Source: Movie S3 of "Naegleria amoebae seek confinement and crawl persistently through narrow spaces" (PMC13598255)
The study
The authors film the non-pathogenic amoeba Naegleria gruberi (strain NEG-M), a relative of the "brain-eating" N. fowleri, in surroundings of different geometry: on flat glass, between two coverslips, in narrow microchannels and in a granular gel. They ask how the surroundings affect the way the cells move.

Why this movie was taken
It is the high-magnification view of cells in the granular gel. Living amoebae were mixed into 0.45% Carbopol, a packing of transparent, water-swollen hydrogel particles about 5 µm across, used as a stand-in for pond sediment. No chemical attractant is described. The image is DIC (transmitted light, grey); there is no fluorescent marker, and the particles are transparent. Two representative cells are shown, apparently one after the other. Letters that appear on some frames are the authors' labels for protrusion type. A min:s clock is printed, reading 00:00 on the first frame and 03:44 on the last; it probably restarts for the second cell. Scale bar 20 µm.

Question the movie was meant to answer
What kind or kinds of protrusion does an amoeba make within a three-dimensional particle matrix, and does this change over time?

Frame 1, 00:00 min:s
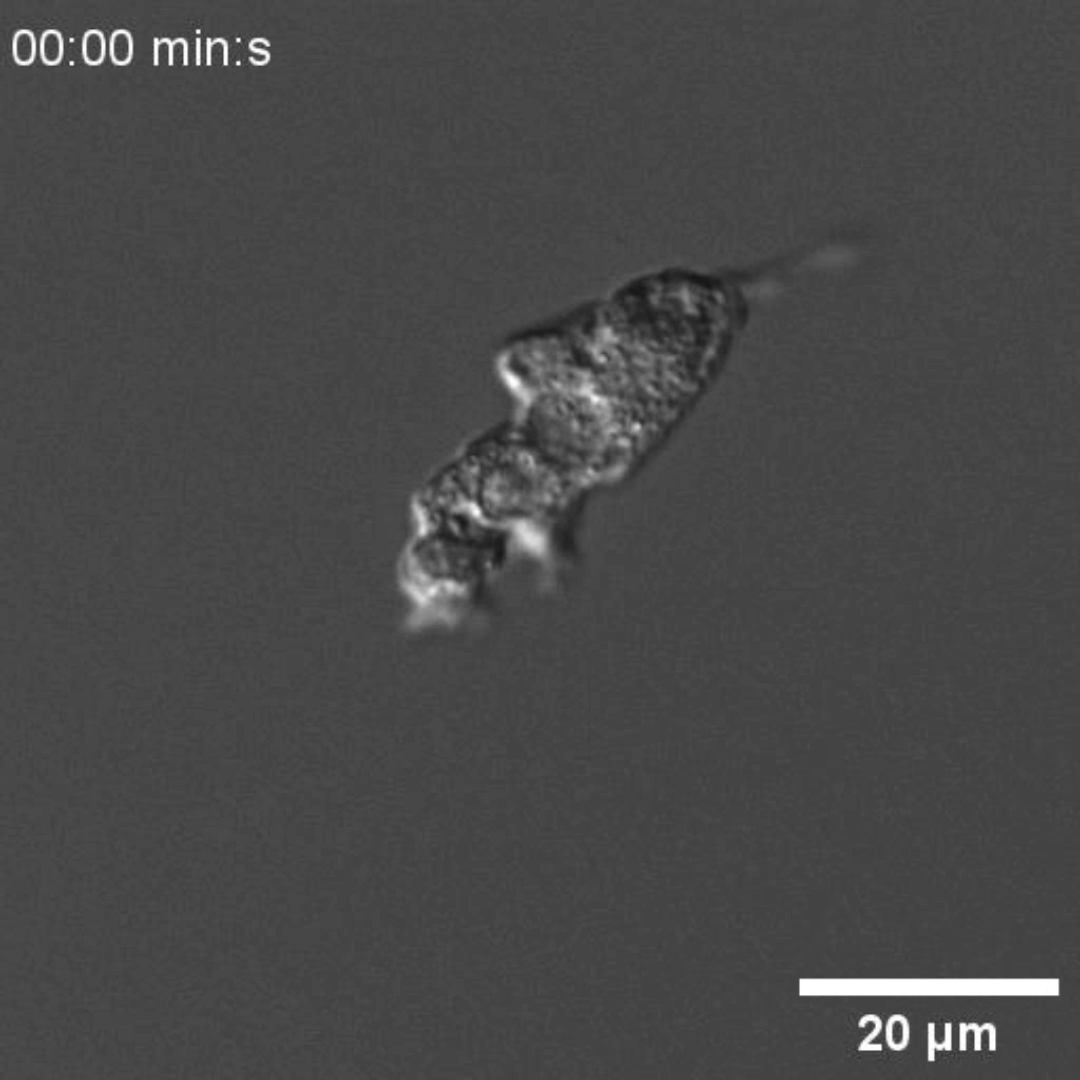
The system is a single Naegleria gruberi amoeba, a crawling cell that has no cytoplasmic microtubules in this stage and so relies on actin and myosin to change shape. From other work, it can advance in two ways: branched (Arp2/3-dependent) actin networks push out thin, often sheet-like pseudopods, or cortical contraction raises internal pressure and the membrane balloons off the cortex as a bleb, which then rebuilds its cortex. On glass, a flat surface guides protrusion; here swollen particles press from all sides, and the experiment asks which mode the cell uses and whether it switches.

The cell is already elongated and irregular, about 35–40 µm long, with a broad, granule-packed body narrowing into lobes separated by indentations. It is probably moulding itself around particles that DIC cannot reveal. Fine tapering strands extend from the broad end, resembling a uroid, the trailing tail of an amoeba, so the opposite, multi-lobed end is probably the front. There the cell bears several small projections, some blurred because they reach out of the focal plane, as expected of a cell exploring gaps in three dimensions. A rounded inclusion mid-body could be the nucleus or a vacuole. One still frame cannot prove direction or separate blebs from actin-driven protrusions; growth speed and shape must decide.

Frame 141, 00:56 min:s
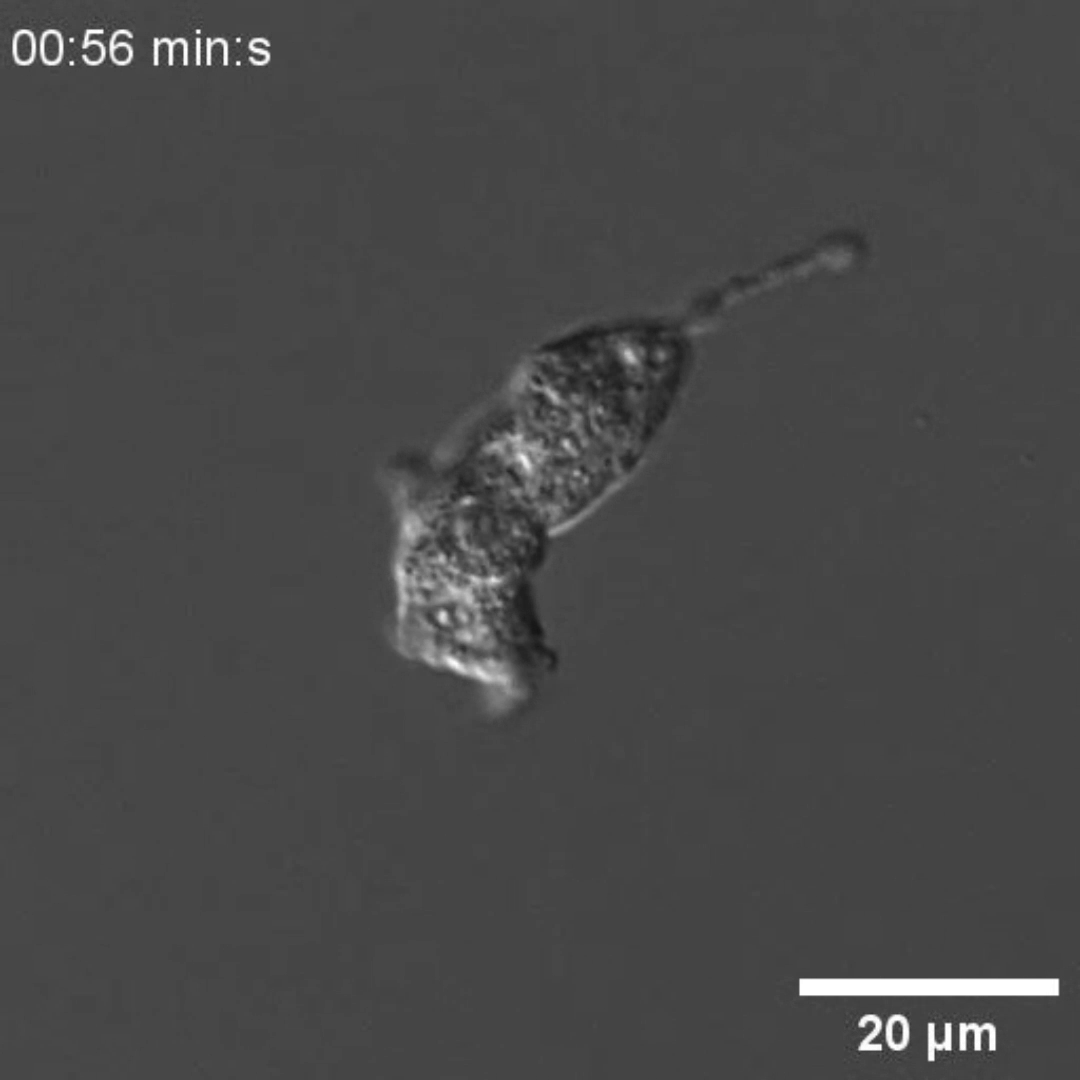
The amoeba is pulling itself forward against its own tail, which settles the direction: the multi-lobed end leads. The tip of the uroid strand stays fixed, probably stuck to the gel, while the cell body's rear draws about 5 µm away, lengthening the strand, which looks beaded by 00:56. That is slow for Naegleria, whose crawling on glass is typically much faster.

The front, once several small projections, consolidates into one broad lobe that granular cytoplasm fills. A smaller lobe on its concave side is absorbed between about 00:19 and 00:46, so only some protrusions win. The opposite indentation stays nearly in place as cytoplasm shifts forward, as if the cell were squeezing past a fixed obstacle.

The angular leading edge favours an actin-driven pseudopod over a rounded bleb, but refocusing before 00:19 partly hides its early growth. By 00:56, new out-of-focus projections appear on the front's flank and tip; their type remains unclear.

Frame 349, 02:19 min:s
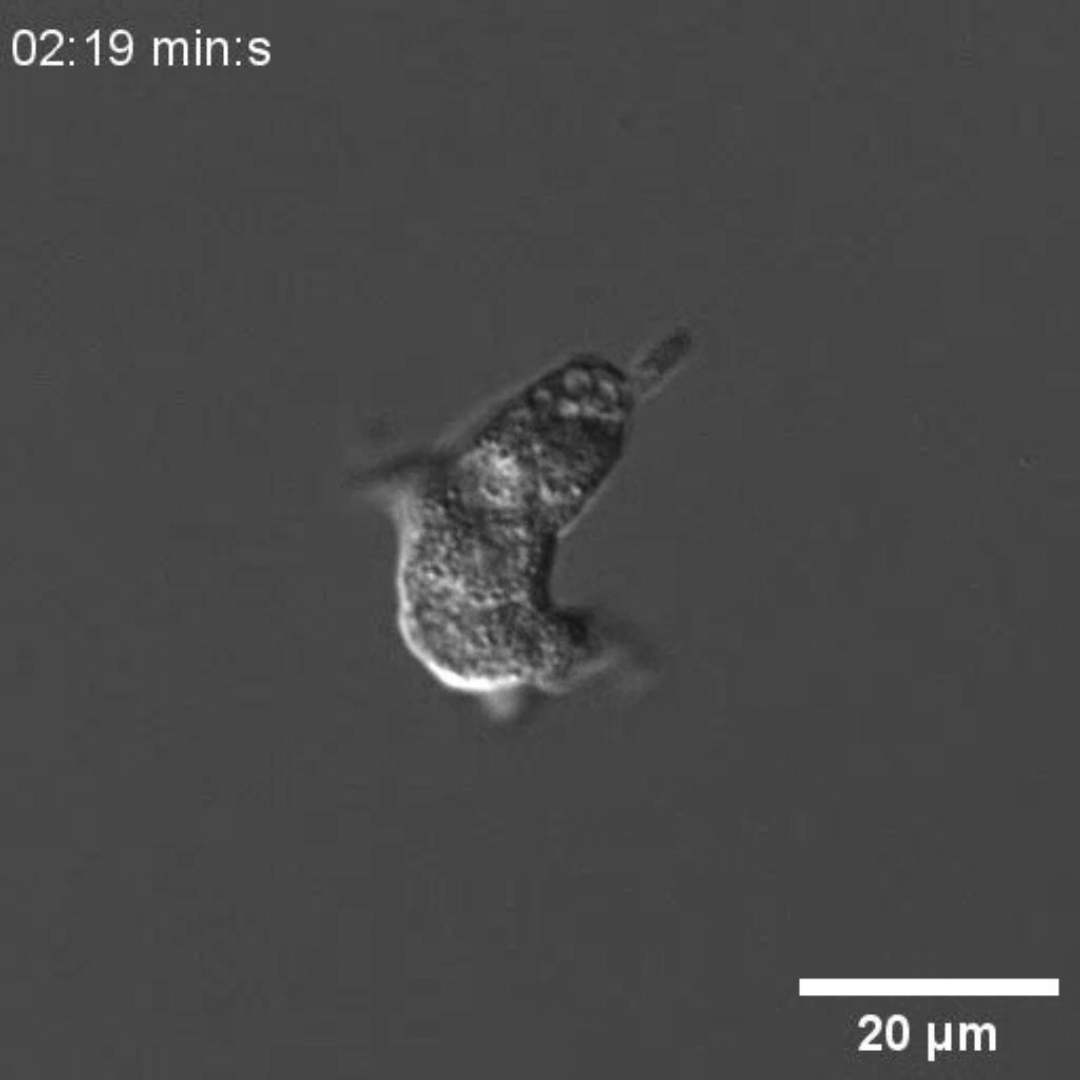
The amoeba retrieves its tail and draws its rear forward while its front probes sideways. The uroid tip, fixed earlier, has evidently let go: the strand shortens progressively from 00:56 to 01:37, its base widening into a cone at 01:09–01:24 before the rear rounds up. This gradual retrieval suggests actomyosin contraction and membrane reabsorption rather than an elastic snap. The rear advances about 6 µm, yet the concave notch stays in place, supporting a squeeze past an unseen obstacle.

The main leading edge smooths but barely advances. Instead, the front's concave side extends a lobe that ends in a faint sheet by 02:19, and the opposite flank's thin projection lengthens. Their slow growth favours actin-driven pseudopods over blebs, although defocus hides their full shape.

At about 02:00 the rear itself bulges: a rounded lobe roughly 2 µm across swells beside the tail remnant within a few seconds. Such speed would suit a small bleb, though a shift in focus could contribute. As the rear moves on, this lobe narrows to a cone and then a short rod by 02:19, so the cell is probably drawing out a new tail. Rounded vesicles gather at the rear, possibly contractile vacuoles, which Naegleria often carries there.

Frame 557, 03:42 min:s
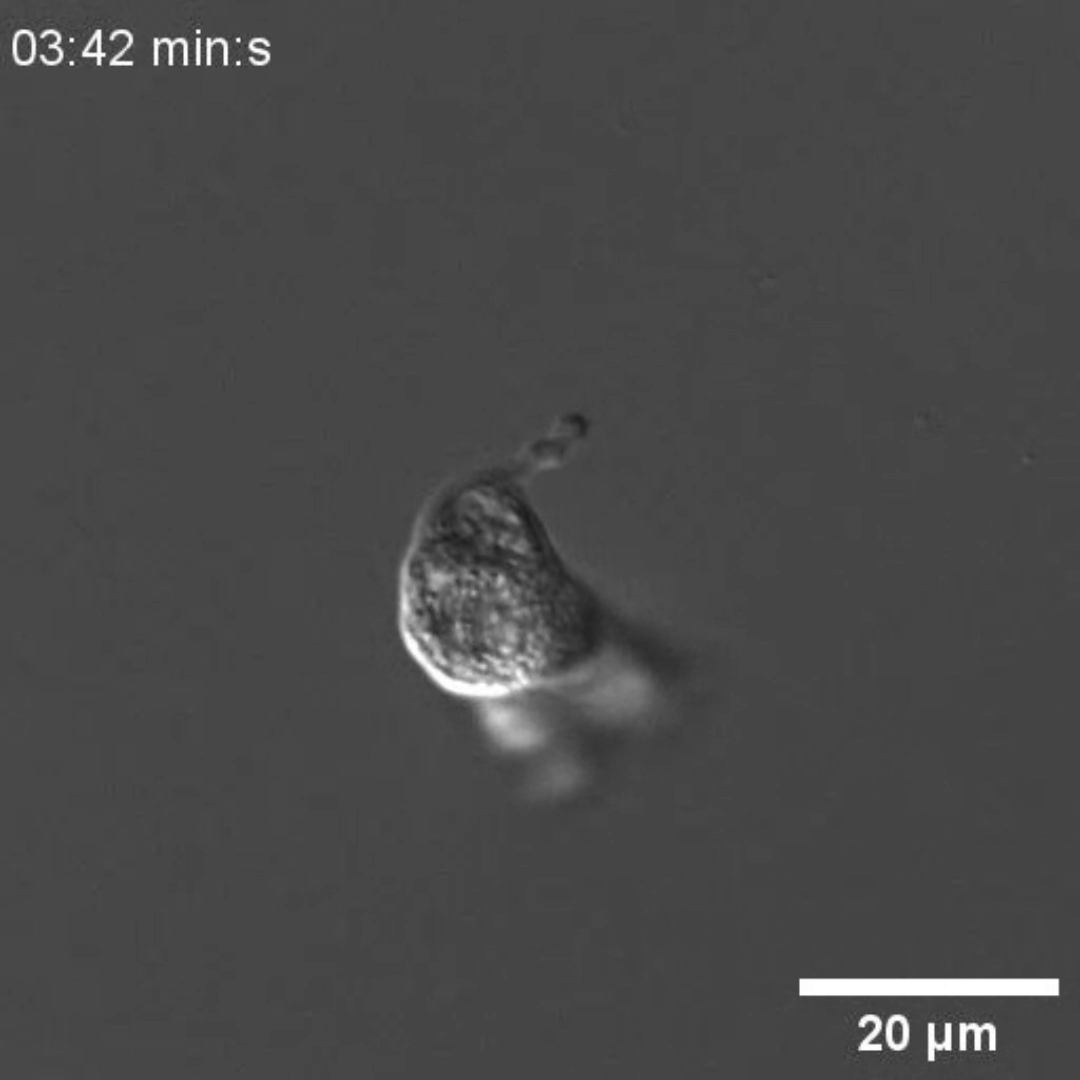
The amoeba blebs at its tail while it shifts its mass out of the focal plane. At 03:04 a smooth, rounded blister about 2 µm across balloons from the tail within roughly a second, and the authors mark it B, presumably "bleb". In unconfined cells filmed for the same study, blebs lack polymerised actin whereas lamellar protrusions contain it. The blister arises on a tail that is being drawn in, so rear contraction could supply the pressure. The tail still ends beaded at 03:42, and the beads are probably similar blisters.

The rear hauls itself about 12 µm forward while the in-focus front edge stays put. Since cell volume should be nearly constant, cytoplasm is probably flowing into two blurred front lobes. The one on the concave side reaches its full extent by about 02:52; the other grows mainly after 03:01 and ends in a farther patch by 03:42. Defocus rounds any shape, so their type stays open. The projection on the opposite flank shrinks away by 03:01, so the cell abandons one direction. The concave notch flattens late, as if the rear were clearing the obstacle.

Rear vesicles merge into one larger vacuole by about 02:40 that gives way to small vesicles by 02:56, consistent with a contractile vacuole filling and emptying.

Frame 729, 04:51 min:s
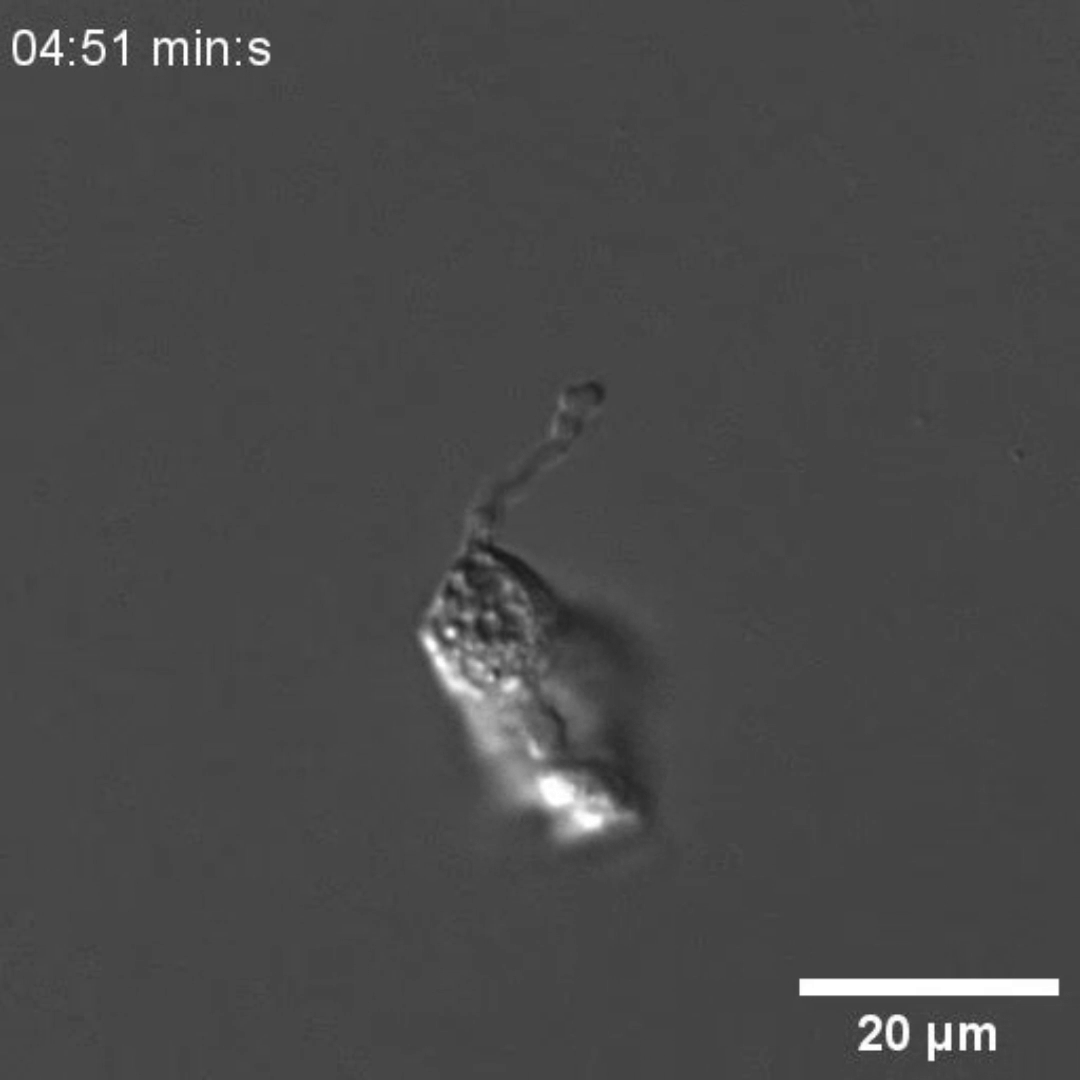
The amoeba pours its body out of the in-focus space into the front lobes while its tail stays anchored. The in-focus body shrinks from about 17 to 12 µm long and its rear advances about 5 µm, yet the main front gains only about 4 µm by 04:04, then holds. Cytoplasm is thus probably filling established protrusions, pushed by rear contraction.

By 04:51 the leading tip is sharper and angular. Its slow advance and lasting angular outline fit an actin-driven pseudopod better than a rounded bleb, although refocusing could account for its sudden clarity. The blurred side lobe persists, so the front remains branched.

The tail tip holds from 03:54 while the strand stretches to about 14 µm, indicating adhesion or snagging. Its end appeared farther back than at 03:42, so defocus may have exaggerated the earlier retrieval. A rear vacuole appears at 04:16, enlarges by 04:28 and is gone by 04:39, leaving small vesicles: probably another contractile-vacuole cycle.

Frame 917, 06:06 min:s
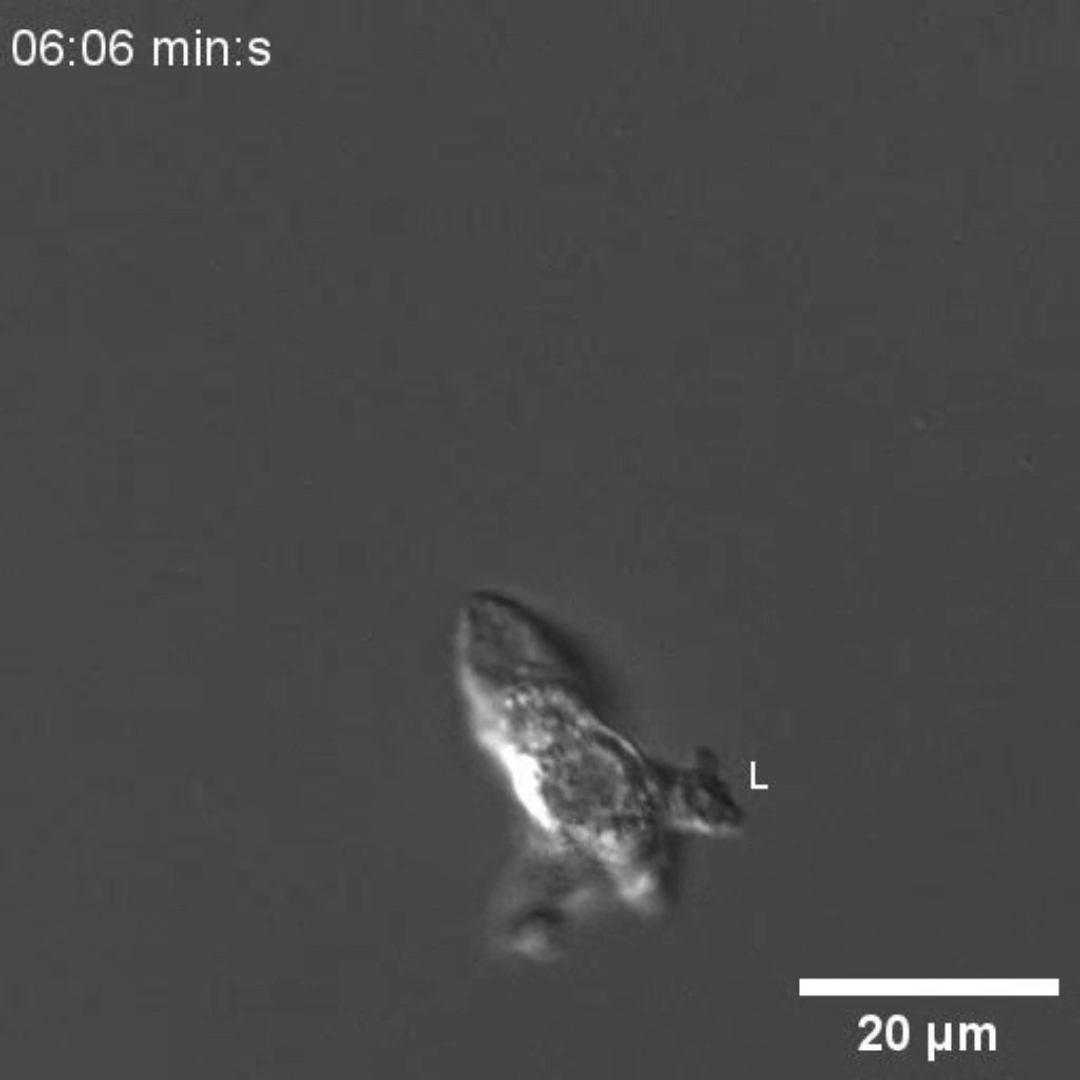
The amoeba probes three directions at its front while it reels in its tail. By 05:03 it has sent out two slender projections; the lateral one persists for about a minute, bends and, after 05:40, widens into an irregular, flattened, pointed structure the authors mark L, presumably "lamellar". A bleb would usually swell smoothly within seconds, so this slow growth and angular margin point to branched actin; the early "finger" may be a sheet seen edge-on. A third, blurred protrusion appears by 05:54 and lengthens, its type unclear.

The body reappears in focus at nearly full length, so the earlier apparent shrinkage was partly due to its depth in the gel. The tail tip holds until 05:03, then the roughly 14 µm strand is drawn in within about 50 s, probably by contraction and membrane reabsorption, while the rear advances only 3–4 µm.

The rear vacuole peaks around 05:16 and is gone by 05:28, roughly 50 s after the previous peak, strengthening the contractile-vacuole reading.

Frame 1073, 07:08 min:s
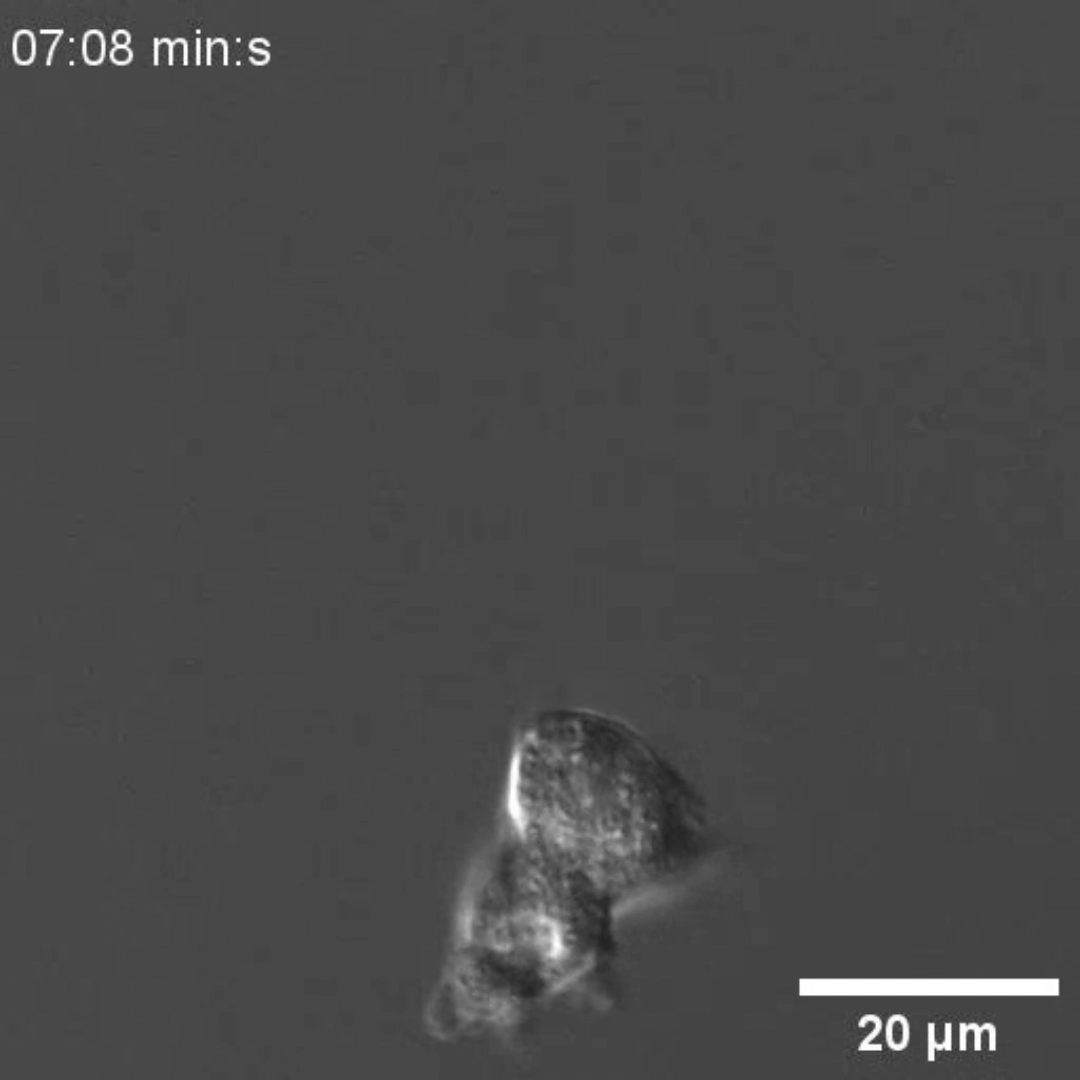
The amoeba routes its cytoplasm into the formerly blurred protrusion and then advances that front with a bleb, giving up the lateral lamella. The L structure blunts and rounds from 06:16 and is largely absorbed by 07:08, so even a well-formed sheet is only an exploratory trial. The winning lobe sharpens and fills with granules by 06:37, although part of that apparent filling is its entry into focus.

Between 06:51 and 06:58 the tip of this lobe swells into a clear, smooth-rimmed bulge, gaining about 4 µm at roughly 0.5 µm/s, several times faster than the same edge moved just before. The authors mark it B, presumably "bleb". Granules enter it from 06:58 and largely fill it within about 6 s, and another clear, rounded rim then swells beyond it by about 07:05. The bleb thus becomes part of the route that the body follows. Blurred, pointed projections persist beside it, possibly lamellar, so the front may be mixed.

The rear rounds up and advances about 9 µm, faster than in the previous minute, while the front gains about 6 µm through a waist that probably marks a gap between particles. Rear contraction could raise the pressure that inflates the bleb and drives cytoplasm forward, though nothing here reports pressure and front traction could contribute. No long uroid strand is visible in focus, so tail drag may be lower.

